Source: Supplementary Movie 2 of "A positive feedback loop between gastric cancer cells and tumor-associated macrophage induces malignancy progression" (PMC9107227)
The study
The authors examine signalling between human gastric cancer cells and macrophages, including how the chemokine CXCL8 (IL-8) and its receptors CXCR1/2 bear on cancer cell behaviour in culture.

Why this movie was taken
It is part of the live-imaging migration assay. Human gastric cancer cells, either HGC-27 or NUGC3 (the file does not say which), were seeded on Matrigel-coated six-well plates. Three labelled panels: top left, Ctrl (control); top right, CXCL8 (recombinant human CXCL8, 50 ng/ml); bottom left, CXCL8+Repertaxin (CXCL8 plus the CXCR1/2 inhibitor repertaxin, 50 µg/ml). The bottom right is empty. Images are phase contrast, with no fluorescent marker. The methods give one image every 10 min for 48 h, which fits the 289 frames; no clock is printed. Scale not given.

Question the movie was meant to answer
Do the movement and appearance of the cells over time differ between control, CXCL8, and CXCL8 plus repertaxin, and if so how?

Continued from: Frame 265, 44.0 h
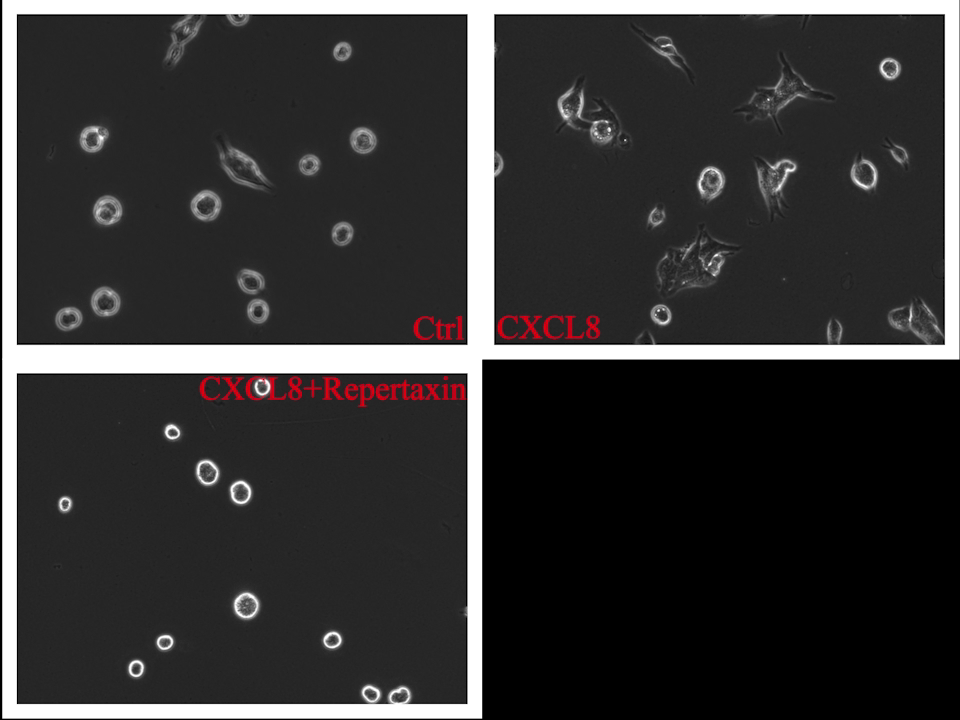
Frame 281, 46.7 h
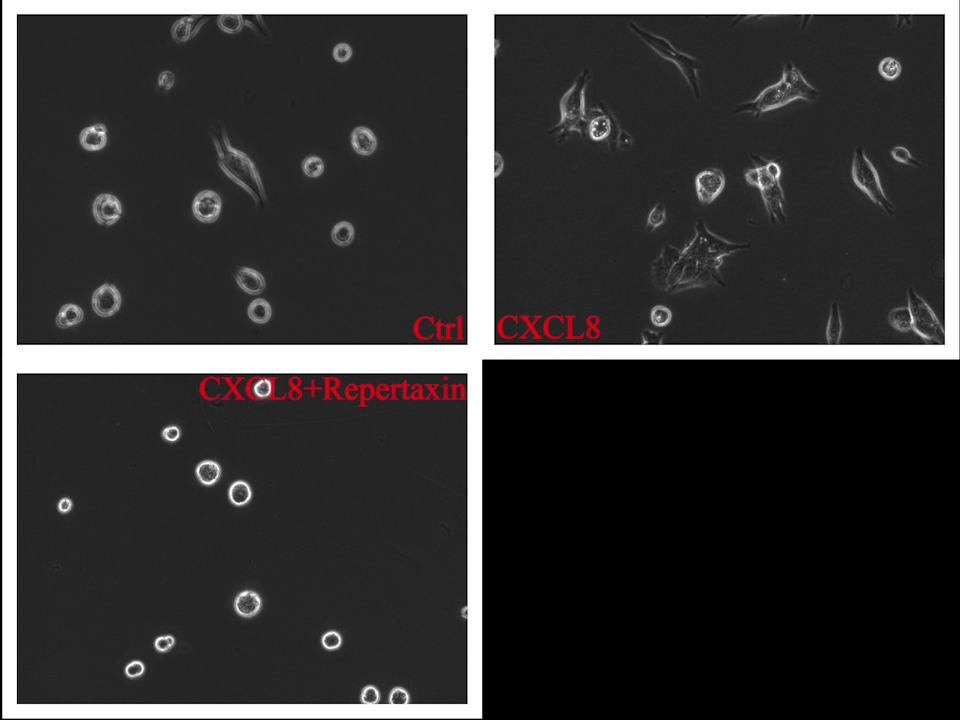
Both unblocked conditions still cycle between grip and recoil, but CXCL8 cells keep the more elaborate, lasting polarity. The round CXCL8 cell that had grown points blebs along one side near 45.3 h and becomes a long spindle by about 45.8 h, and the large multi-pronged cell in the upper field consolidates to a narrower axis by 46.7 h, probably as contraction clears competing fronts. The bright region in the central cluster subsides by 44.8 h and leaves at most a small bright body at the margin, so no sizeable member departs. The bulb-bearing cell forms a second rounded lobe at 45.3 h and later a side lobe, consistent with blebbing or a loosely joined neighbour.

In control, the central spindle shortens at 45.3 h and re-extends. The uppermost clump's process pinches at 46.2 h and parts within about 10 min; the main body recoils and a small grainy body is left behind, a torn fragment or a small cell leaving the clump.

Repertaxin cells in full view remain unspread, and the edge-cut one has drawn its process back by 46.7 h. One small cell notches at 46.5 h and bears an unequal lobe at 46.7 h, which could be a bleb, a division or two partners shifting.

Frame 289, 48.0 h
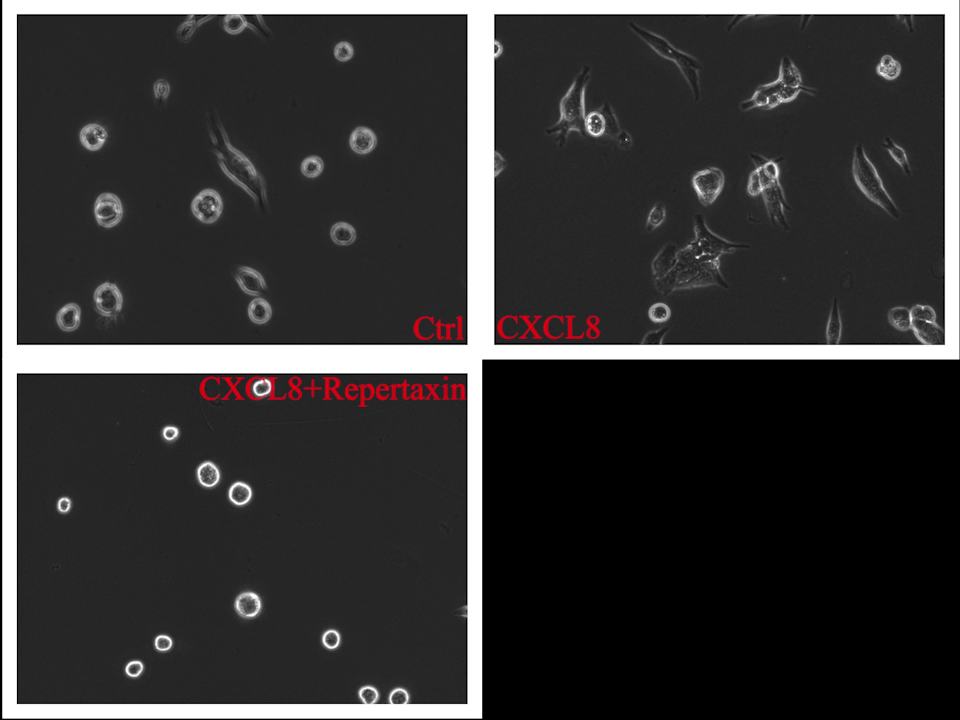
The film ends with CXCL8 cells still switching between adhesion and recoil. The small tailed cell beside the long spindle, which had rounded at 46.7 h, draws out again into a narrow spindle of its own by 47.8 h. The multi-pronged upper cell gathers a rounded, bright-edged region at one end from about 47.3 h, which a bright cleft crosses by 47.8 h. The lower-corner group rounds abruptly into three lobes between 47.8 and 48.0 h, and a still-round cell at the upper side bulges into lobes. Contraction within multicellular clumps could explain all three, but a member rounding and dividing would look the same.

Control spreading advances modestly: the central spindle lengthens, the pointed lower cell narrows, and the compacted former pair near the lower corner sends out short processes by 48.0 h. With repertaxin, the lobed cell is one outline again by about 47.3 h, the edge-cut cell re-extends its point, and all fully visible cells remain round.

Overall, CXCL8 brings earlier, more widespread and more elaborate spreading, with modest net travel. Blockade holds cells below control, consistent with CXCR1/2 dependence. Continued division there argues against gross toxicity, although one field per condition cannot exclude a milder off-target effect or seeding differences.

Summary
Gastric cancer cells on Matrigel must overcome cortical tension and grip the matrix before they can polarise and crawl. All start as rounded cells or small clumps (0 h), and touching partners compact over the first hours in every condition. With CXCL8, one former doublet protrudes from about 9 h and is well spread by 16.5 h. Three cells or clumps are spread by 22.5 h, others join from about 29 h, and most are spindle-shaped or many-pronged by 48 h. These shapes repeatedly recoil and re-extend, probably as actin-driven protrusion competes with myosin contraction and adhesion release. In control, the first lasting protrusion appears at about 37.5 h, and a minority of cells have spread by 48 h. With repertaxin, one flat cell is tapered from about 3 to 12 h, then rounds up; one cell cut by the field's edge extends and withdraws a process after 43.5 h; all fully visible cells are round at the end. Cells divide in every condition, and their daughters usually compact back into one outline. CXCR1/2 can signal through Gαi proteins, PI3K, FAK and Src (PMC3817732). The slow onset would suit a change in gene expression: in liver cancer cells, CXCL8 raises integrin β3 through PI3K/Akt (PMC6829822). The movie shows no signalling directly.

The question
The movie answers this partly. Appearance differs clearly: by 31.5 h CXCL8 cells carry flat lobes and prongs while control and repertaxin cells are nearly all round. By 41.8 and 48.0 h the order is CXCL8, then control, then repertaxin. Movement differs less: median net displacement over 48 h is about 0.6 starting cell diameters with CXCL8, 0.2 in control and 0.4 with repertaxin, partly reflecting shape change. Only two CXCL8 tracks exceed about one diameter; the small spindle near the lower edge travels about four, mostly between 28 and 44 h. With one field each, fewer starting cells with repertaxin and no inhibitor-only control, receptor blockade cannot be separated from off-target effects or seeding, though continuing division argues against gross toxicity. The paper's other movies limit generality: in one with the same three labels (Additional file 5) cells are still round in every panel at 48 h, and in another (Additional file 7) CXCL8 cells spread widely but some receptor-silenced cells spread too.

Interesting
First, multicellular clumps often spread before singles: the first CXCL8 spreader and the first control spreader both began as touching pairs. Clumps may share matrix or concentrate secreted CXCL8. Confidence is low to moderate, because some singles spread early and the repertaxin field has few clumps. Seeding sorted singles and defined doublets, with and without CXCL8-neutralising antibody, would test this.

Second, touching pairs and newly divided cells alike become single outlines, and some groups later show internal boundaries. The rounded bodies are therefore probably small compacted clones rather than giant single cells, held by reversible cadherin adhesion; engulfment or fusion could occur in pairs that never separate. Membrane and nuclear labels in two mixed colours, plus E-cadherin blocking, would distinguish these.

Third, division and spreading come apart. Round cells split abruptly into two equal lobes in control (12.7, 28.2 and 35.5 h), in CXCL8 (22.8 and 29.3 h) and at least five times with repertaxin (18.2, 18.8, 27.1, 30.7 and 41.0 h), where almost nothing spreads. Blockade may thus act on matrix grip more than on the cell cycle. Confidence is moderate that these are divisions and low on rates, since clumps hide many. A nuclear marker with an inhibitor-only control would test it.

